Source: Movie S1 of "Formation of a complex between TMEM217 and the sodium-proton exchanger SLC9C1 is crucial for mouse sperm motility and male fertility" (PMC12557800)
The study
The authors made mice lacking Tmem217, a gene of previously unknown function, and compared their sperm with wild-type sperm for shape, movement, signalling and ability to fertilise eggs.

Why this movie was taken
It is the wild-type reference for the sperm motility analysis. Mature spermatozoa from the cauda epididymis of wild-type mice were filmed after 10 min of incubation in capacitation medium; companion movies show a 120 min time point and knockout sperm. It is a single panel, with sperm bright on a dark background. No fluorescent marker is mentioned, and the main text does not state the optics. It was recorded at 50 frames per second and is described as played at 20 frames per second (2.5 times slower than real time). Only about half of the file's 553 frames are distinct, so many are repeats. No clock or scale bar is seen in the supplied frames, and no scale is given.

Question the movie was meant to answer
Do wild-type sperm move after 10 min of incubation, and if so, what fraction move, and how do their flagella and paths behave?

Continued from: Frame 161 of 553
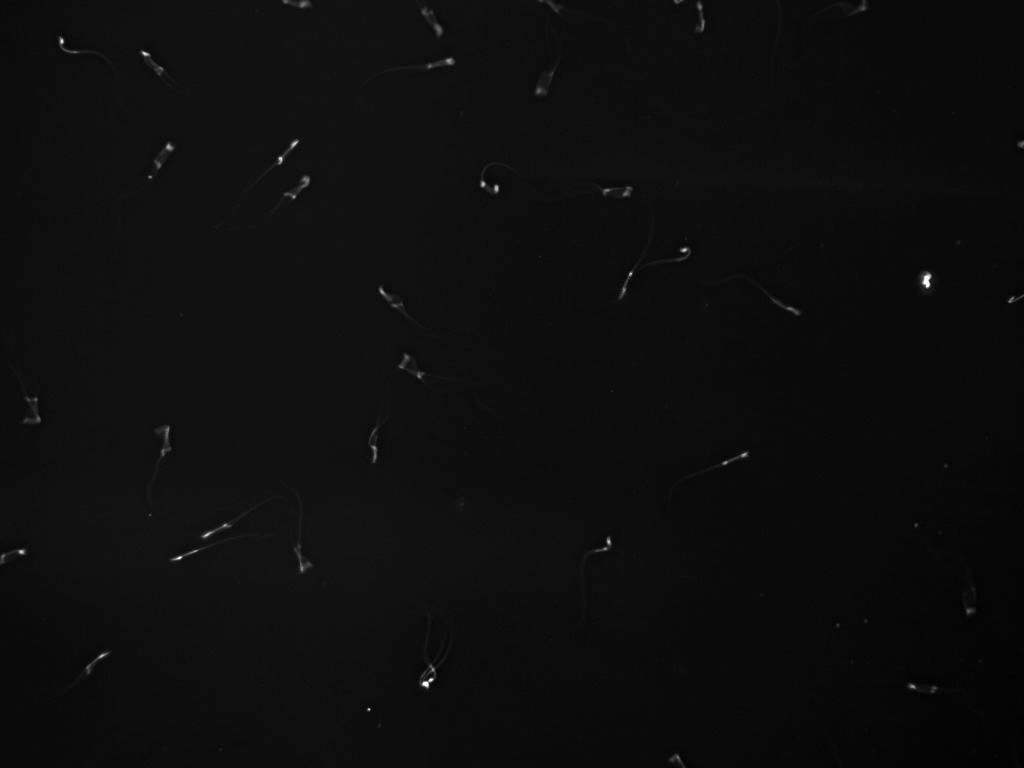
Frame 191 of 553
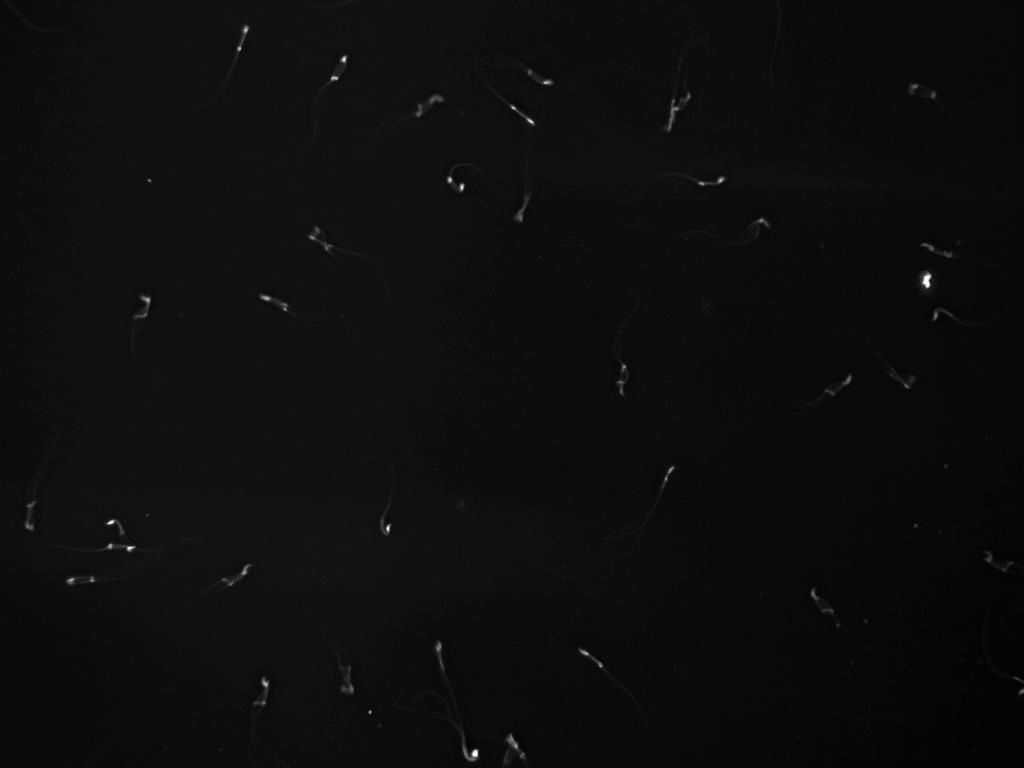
The joined pair turns again during a third close encounter, so contact or local flow regains some support as a cause, although it failed to turn the pair last time. A lone sperm comes up from below, passes close beside the heads and crosses over the paired flagella. As it draws near, the pair swings from nearly straight down to obliquely down and rightward, and keeps advancing. Its two flagella also change shape throughout, so a brief thrust imbalance remains possible.

Near the left edge, the slow hooking cell is crossed and outrun by its leftward neighbour, which goes roughly twice as far, and a third sperm swims the opposite way between them without sticking. At the upper left, the circling sperm completes its U-turn, rotating from upward-left to straight up before leaving, so its one-sided bending persists through about half a circle.

The curled cell covers only about a third of a typical distance, its fold intact as another sperm passes nearby. The upper filament remains still.

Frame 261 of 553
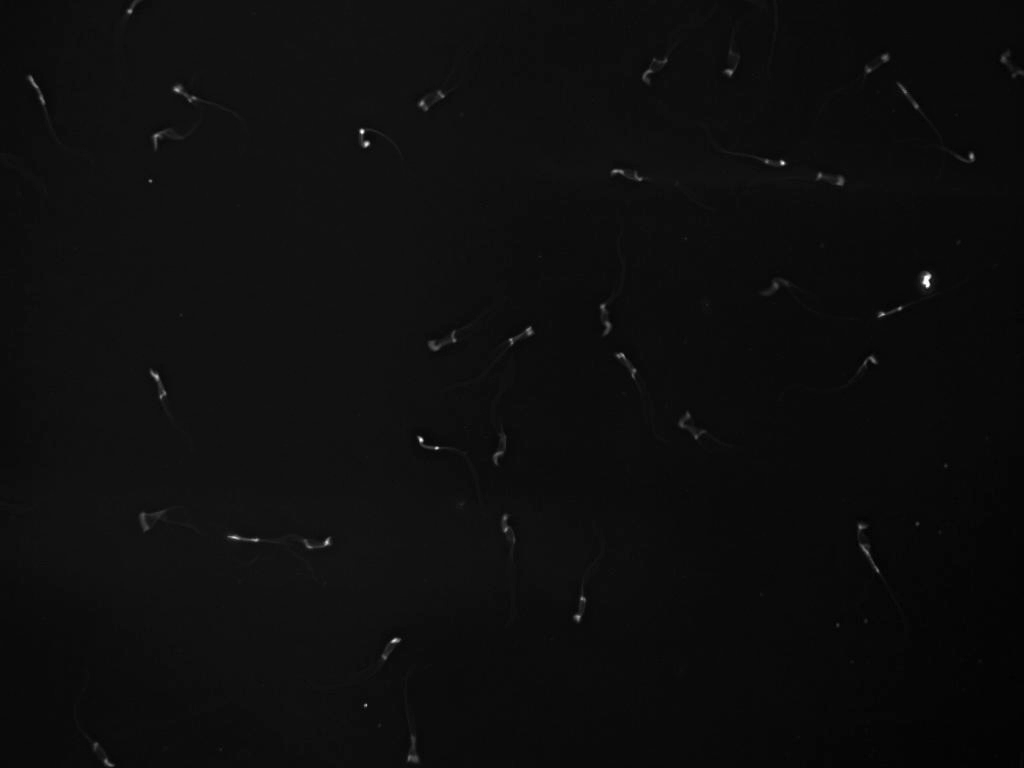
The wild-type flagella keep driving cells through a crowded patch at lower left without losing speed. The sperm that passed between the slow hooking cell and its neighbour keeps swimming rightward while three others cross it in turn: one going upward, one head-on, then another leftward. Its heading and pace barely change, so close passes do not necessarily steer a sperm; some probably involve no contact because the cells swim at different depths.

Its slower pace, about half that of the swimmer running diagonally up and right from the same region, persists throughout, so it probably reflects that cell's own beat. The head-on swimmer did turn from obliquely upward to leftward after an earlier meeting with a downward sperm, though bend asymmetry could explain this too.

At the upper-left edge, a sperm traces the clockwise U-turn for a third time, with no neighbour to steer it, so one cell with a persistently one-sided beat is the likeliest explanation. The joined pair has left over the lower edge. The curled cell covers less than a third of the diagonal swimmer's distance, fold intact; the upper filament stays still.

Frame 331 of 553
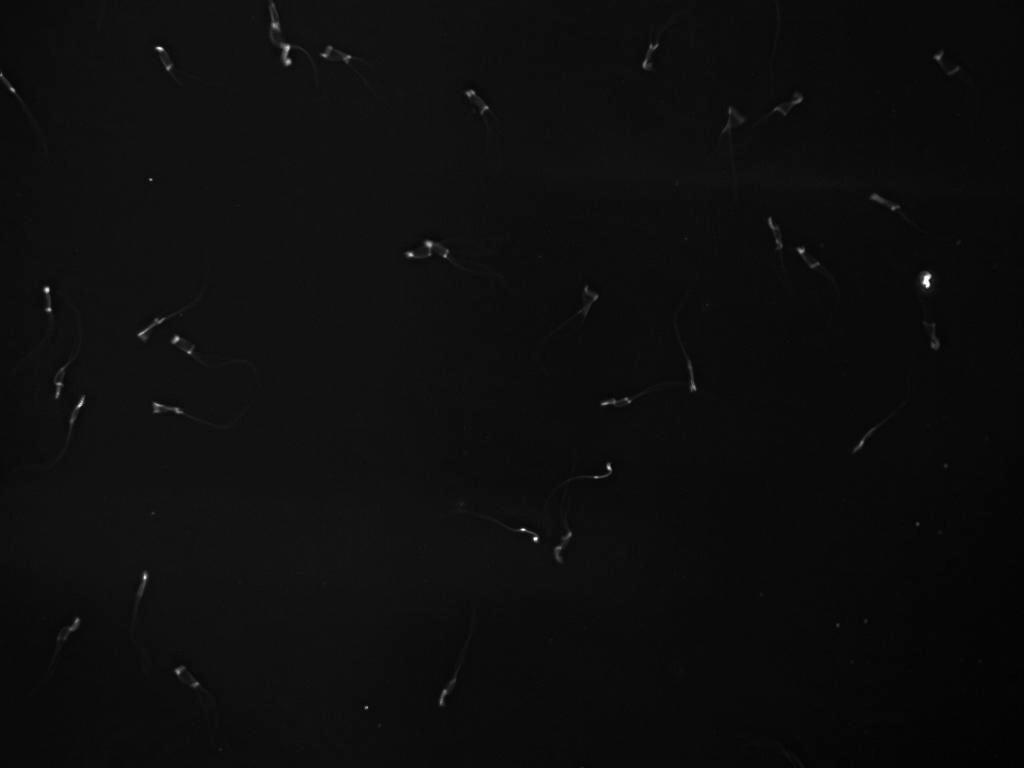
The wild-type sperm keep swimming progressively, and some now travel side by side without joining. To the left of centre, one sperm heading up and left meets another heading down and left. They appear to cross, then both run almost straight leftward, in parallel and at similar pace. At the right, two nearly overlapping cells part slightly and keep closely matched upward courses, their midpieces still sweeping. Flow or brief contact could have aligned them, but similar thrust and headings could also look like this.

Other meetings leave no such match: above the centre, a down-left swimmer is crossed by an upward one, holds course, and then overlaps a second. At the upper-left edge, the clockwise arc has begun a fourth time, so the circling beat is stable over several seconds.

The rightward cell covers little more than half the distance of that passing the curled cell, supporting a slow beat of its own. The curled cell manages about a third, fold intact even after that pass. The upper filament remains still; no other immotile sperm is evident.

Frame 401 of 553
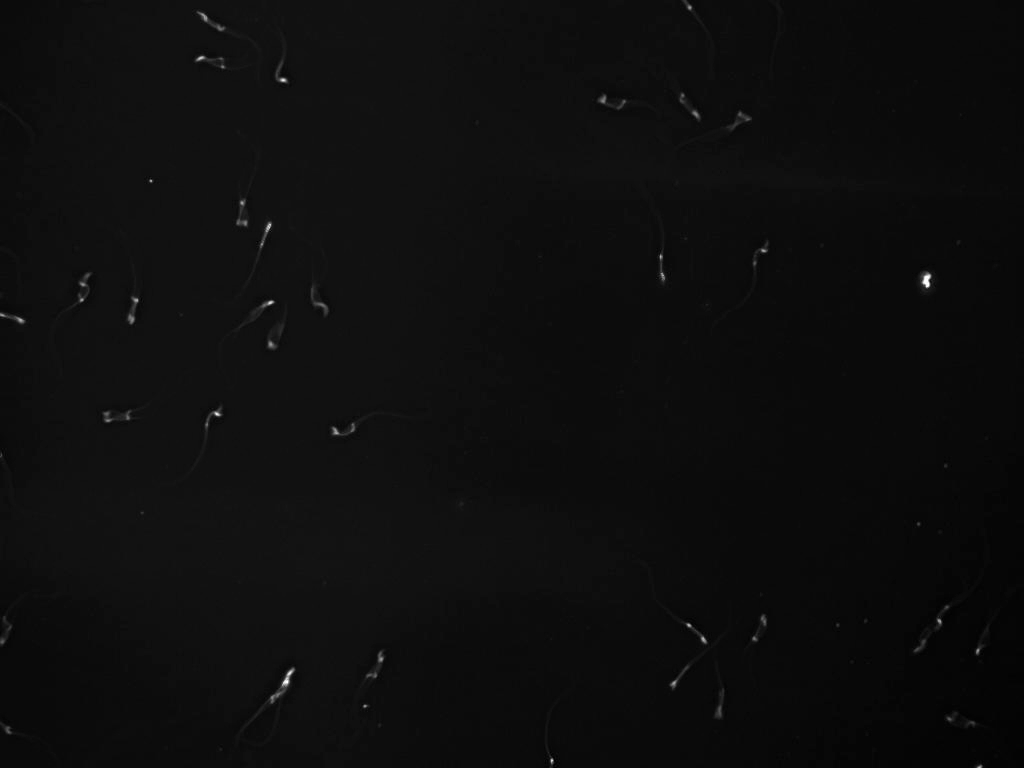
The wild-type sperm keep their thrust as the left side fills, and close meetings leave separate swimmers. Two sperm descend past the curled cell near the upper left, run side by side at matched pace and drift apart, so they were aligned rather than attached. Lower down, one sperm heading up and another heading down-left meet almost head to head, yet both keep going. The upward swimmers then slip past the descending ones without stalling.

The earlier parallel leftward swimmers soon diverge, one resuming its up-left course, so their alignment was probably brief yaw or coincidence rather than lasting coupling. The slower rightward cell bends toward down-right and covers about 70% of a brisk neighbour's distance, roughly matching a nearby downward swimmer. It therefore sits within a spread of speeds rather than being an outlier.

At lower left, a two-tailed figure advances at ordinary pace; attachment is uncertain. The curled cell, crossed by several others, creeps to the upper edge with its fold unchanged, and the circling sperm again leaves upward. The upper filament remains still.

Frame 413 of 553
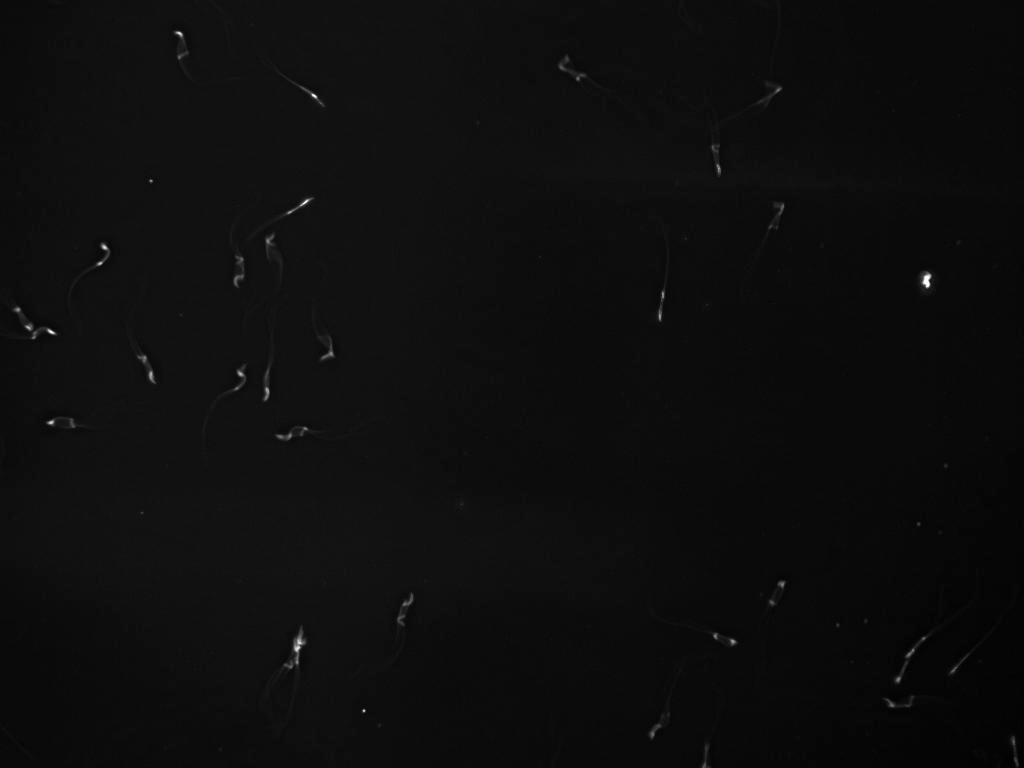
The two-tailed figure at lower left now looks more like attached sperm whose flagella beat out of step. Its midpieces cross, close and splay again while the heads advance together; a crossing would probably have separated by now, though aligned swimmers remain possible. It is two to three times as bright as single sperm and at times shows three tails, so a third cell may be attached. It covers about two-thirds of the distance of the single sperm beside it, but that neighbour is among the fastest here, and the group stays close to the typical pace. Its thrusts therefore add well enough to carry several heads.

In the crowded left-hand group, a steeply upward swimmer passes a descending one and veers strongly toward the upper right, while the descending cell hardly changes course. Contact or local flow could have deflected the first, but asymmetric bending could do the same. A neighbouring upward sperm instead straightens its course as it slips past another descending cell. Near the upper right, a brisk downward swimmer crosses a slower upward one and both continue, so thrust survives these encounters. The upper filament remains still.

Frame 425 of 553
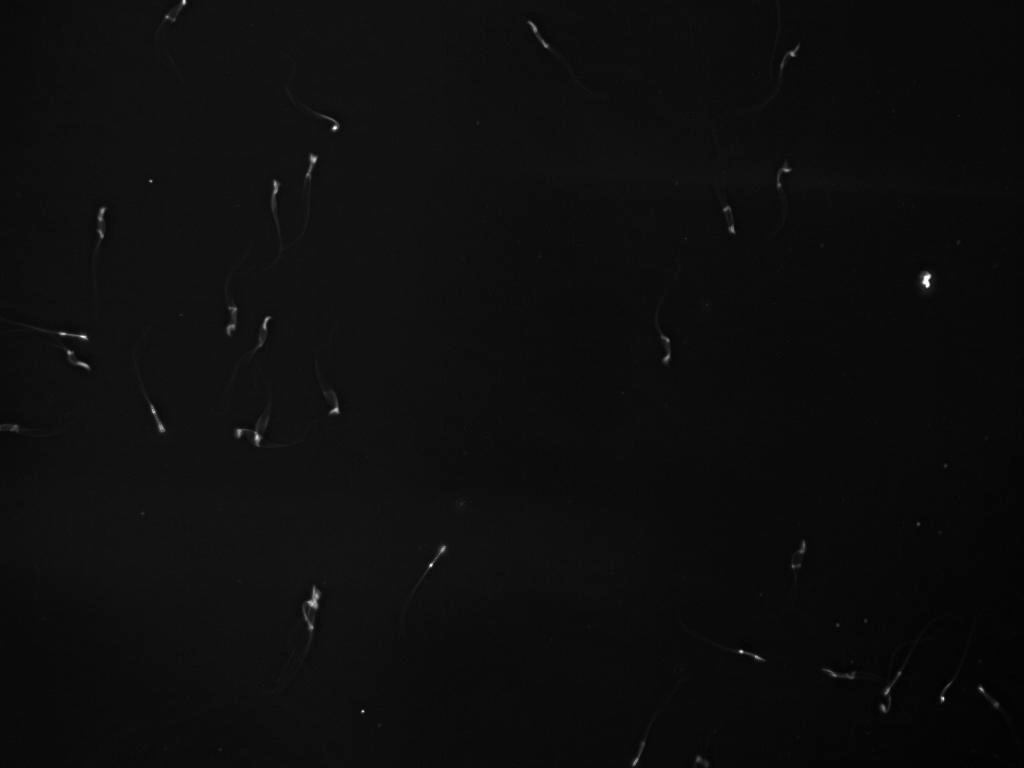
The wild-type sperm keep their beat, and the upward swimmer that seemed deflected has come back on course. After its veer toward the upper right it climbs almost vertically beside another upward cell, so I should correct my last note: the veer was largely yaw from asymmetric strokes, not a lasting deflection. Just below, another upward sperm slips past descending cells while its midpiece bends and straightens.

At the left edge, two overlapped sperm move rightward and separate into parallel tracks at similar pace, so they were aligned, not attached. In contrast, the two-tailed figure keeps its heads together while its midpieces loop and close. It covers about three-quarters of the fast single neighbour's distance, which matches the typical swimmer, so being joined costs it little speed.

A descending sperm now overlaps the midpiece of a leftward one; neither has clearly stalled. At lower right, a brisk leftward swimmer crosses a slower descending cell and continues. The upper filament remains still.

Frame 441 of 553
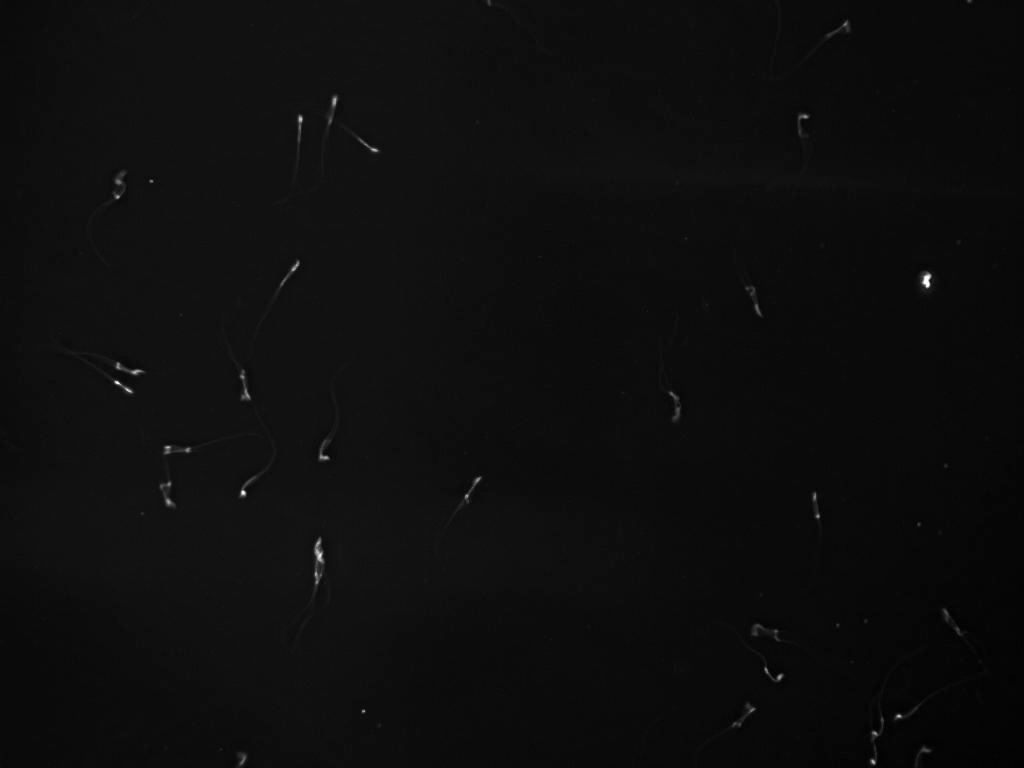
The overlapping cells at the left resolve as a crossing: the leftward sperm emerges with its midpiece still flexing, and the descending sperm continues downward more slowly, so neither flagellum lost its thrust. Just above, an up-right swimmer and a descending one also pull apart cleanly. Near the upper left, a sperm heading down and right makes little headway while an upward cell passes over its front end, then advances faster once clear. Brief mechanical or hydrodynamic hindrance is possible, but so is yaw.

The two rightward swimmers overlap again and then part slightly, so my "parallel tracks" was too simple. Their heads separate, which argues against head attachment, but whether flow keeps them close is unclear.

The two-tailed figure keeps its heads together through looping and narrowing, covering a little over 80% of a typical sperm's distance and about 60% of its fast single neighbour's. At lower right, a bending cell manages only about a third of the distance of the leftward sperm passing it, and it was already slow before they met. The upper filament remains still.

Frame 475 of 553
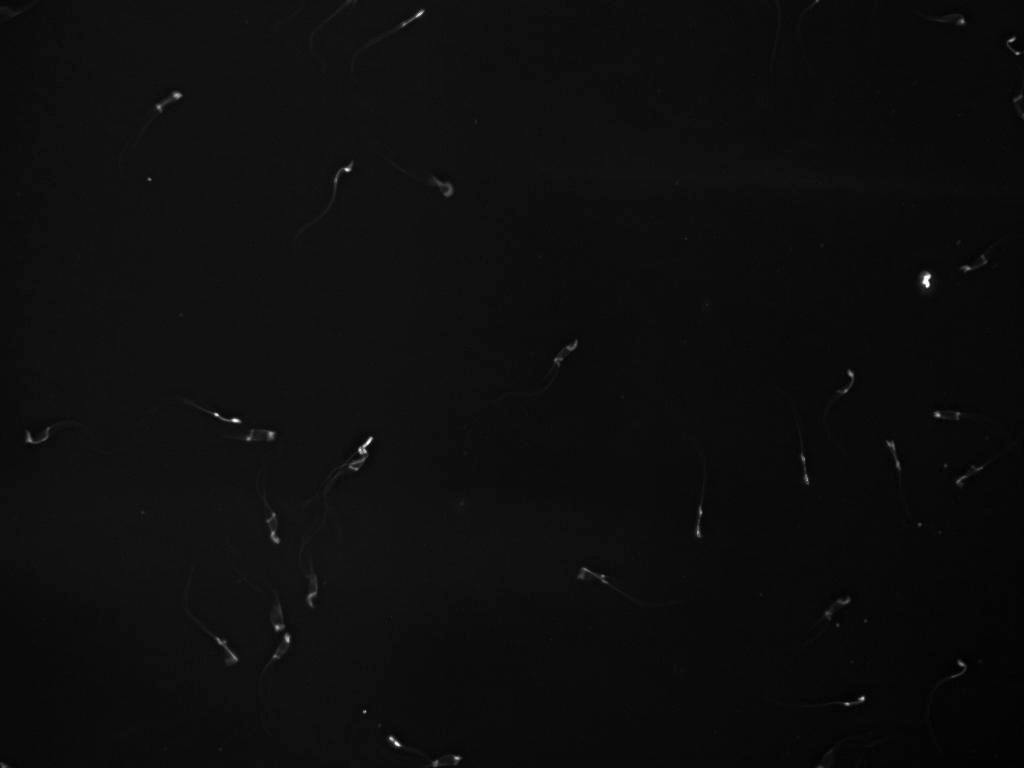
The two-tailed figure meets a descending sperm almost head-on, and both keep their thrust. The descending cell runs down across the paired tails and emerges on nearly its original course, while the pair's heads stay together through looping and closing midpieces, strengthening the case for attachment. The pair also shifts by roughly 25 degrees toward upper right. Contact or local flow could have tipped it, but unequal thrust from its two flagella remains possible.

The two rightward swimmers overlap again, line up, and end with one clearly ahead of the other, so they are separate cells with different speeds.

The down-right swimmer near the upper left still covers less than half the distance of the brisk up-right cell near the centre, although nothing now crosses it. I should therefore favour a weak or asymmetric beat over hindrance as the cause of its slowness. At lower left, two single sperm have just met head to head, with no outcome yet. The upper filament remains still.

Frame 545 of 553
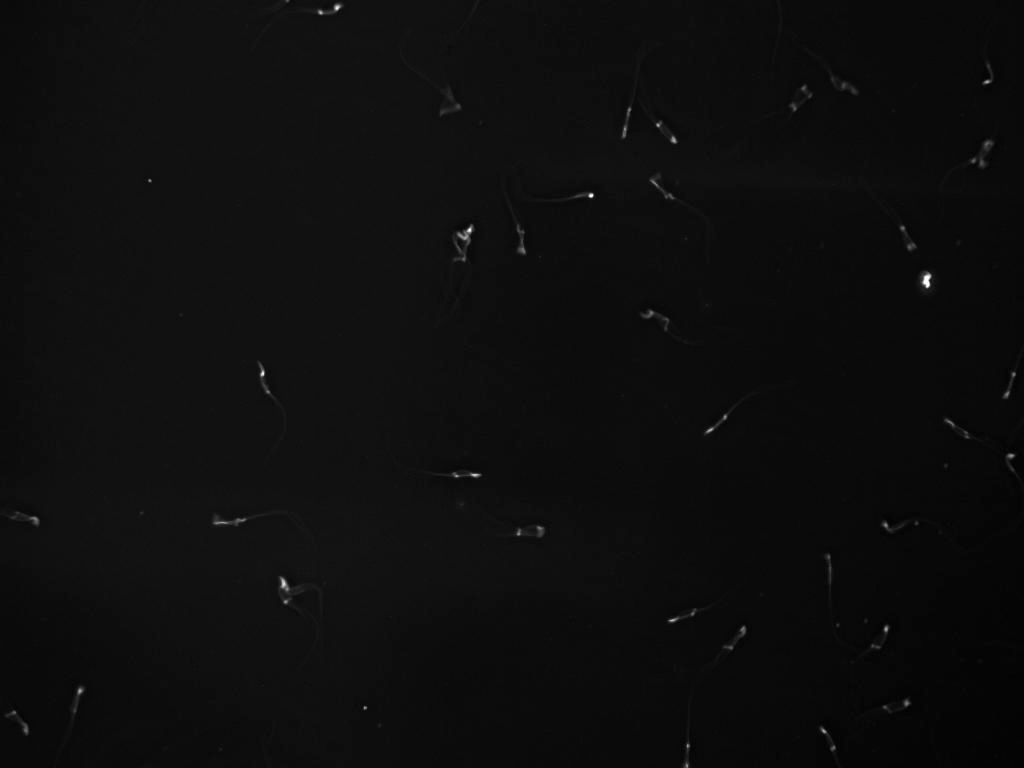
The wild-type sperm keep swimming progressively to the end of the sampled record, and the head-to-head meeting at lower left leaves no stalled cell. The upward sperm slips past the descending one and climbs almost straight, while descending swimmers continue downward. A leftward sperm then passes just behind it at an unchanged pace.

The joined group stays together and holds its up-right course while its midpieces loop and splay. It covers about two-thirds of the leftward swimmer's distance, but that cell is unusually fast; against typical swimmers the group manages nearly 90%. A second two-tailed figure, climbing at lower left since it came in over the lower edge, keeps its heads together while other sperm cross it, so attachment is likely. It covers about three-quarters of a typical distance.

The slow down-right sperm turns nearly horizontal before a descending cell crosses it, covering about 40% of the leftward sperm's distance and half of a typical one, which supports an intrinsically weak or asymmetric beat. Nearly all identifiable wild-type sperm are therefore motile by 10 min, with varied speeds and paths; the still upper filament remains the only possible exception.

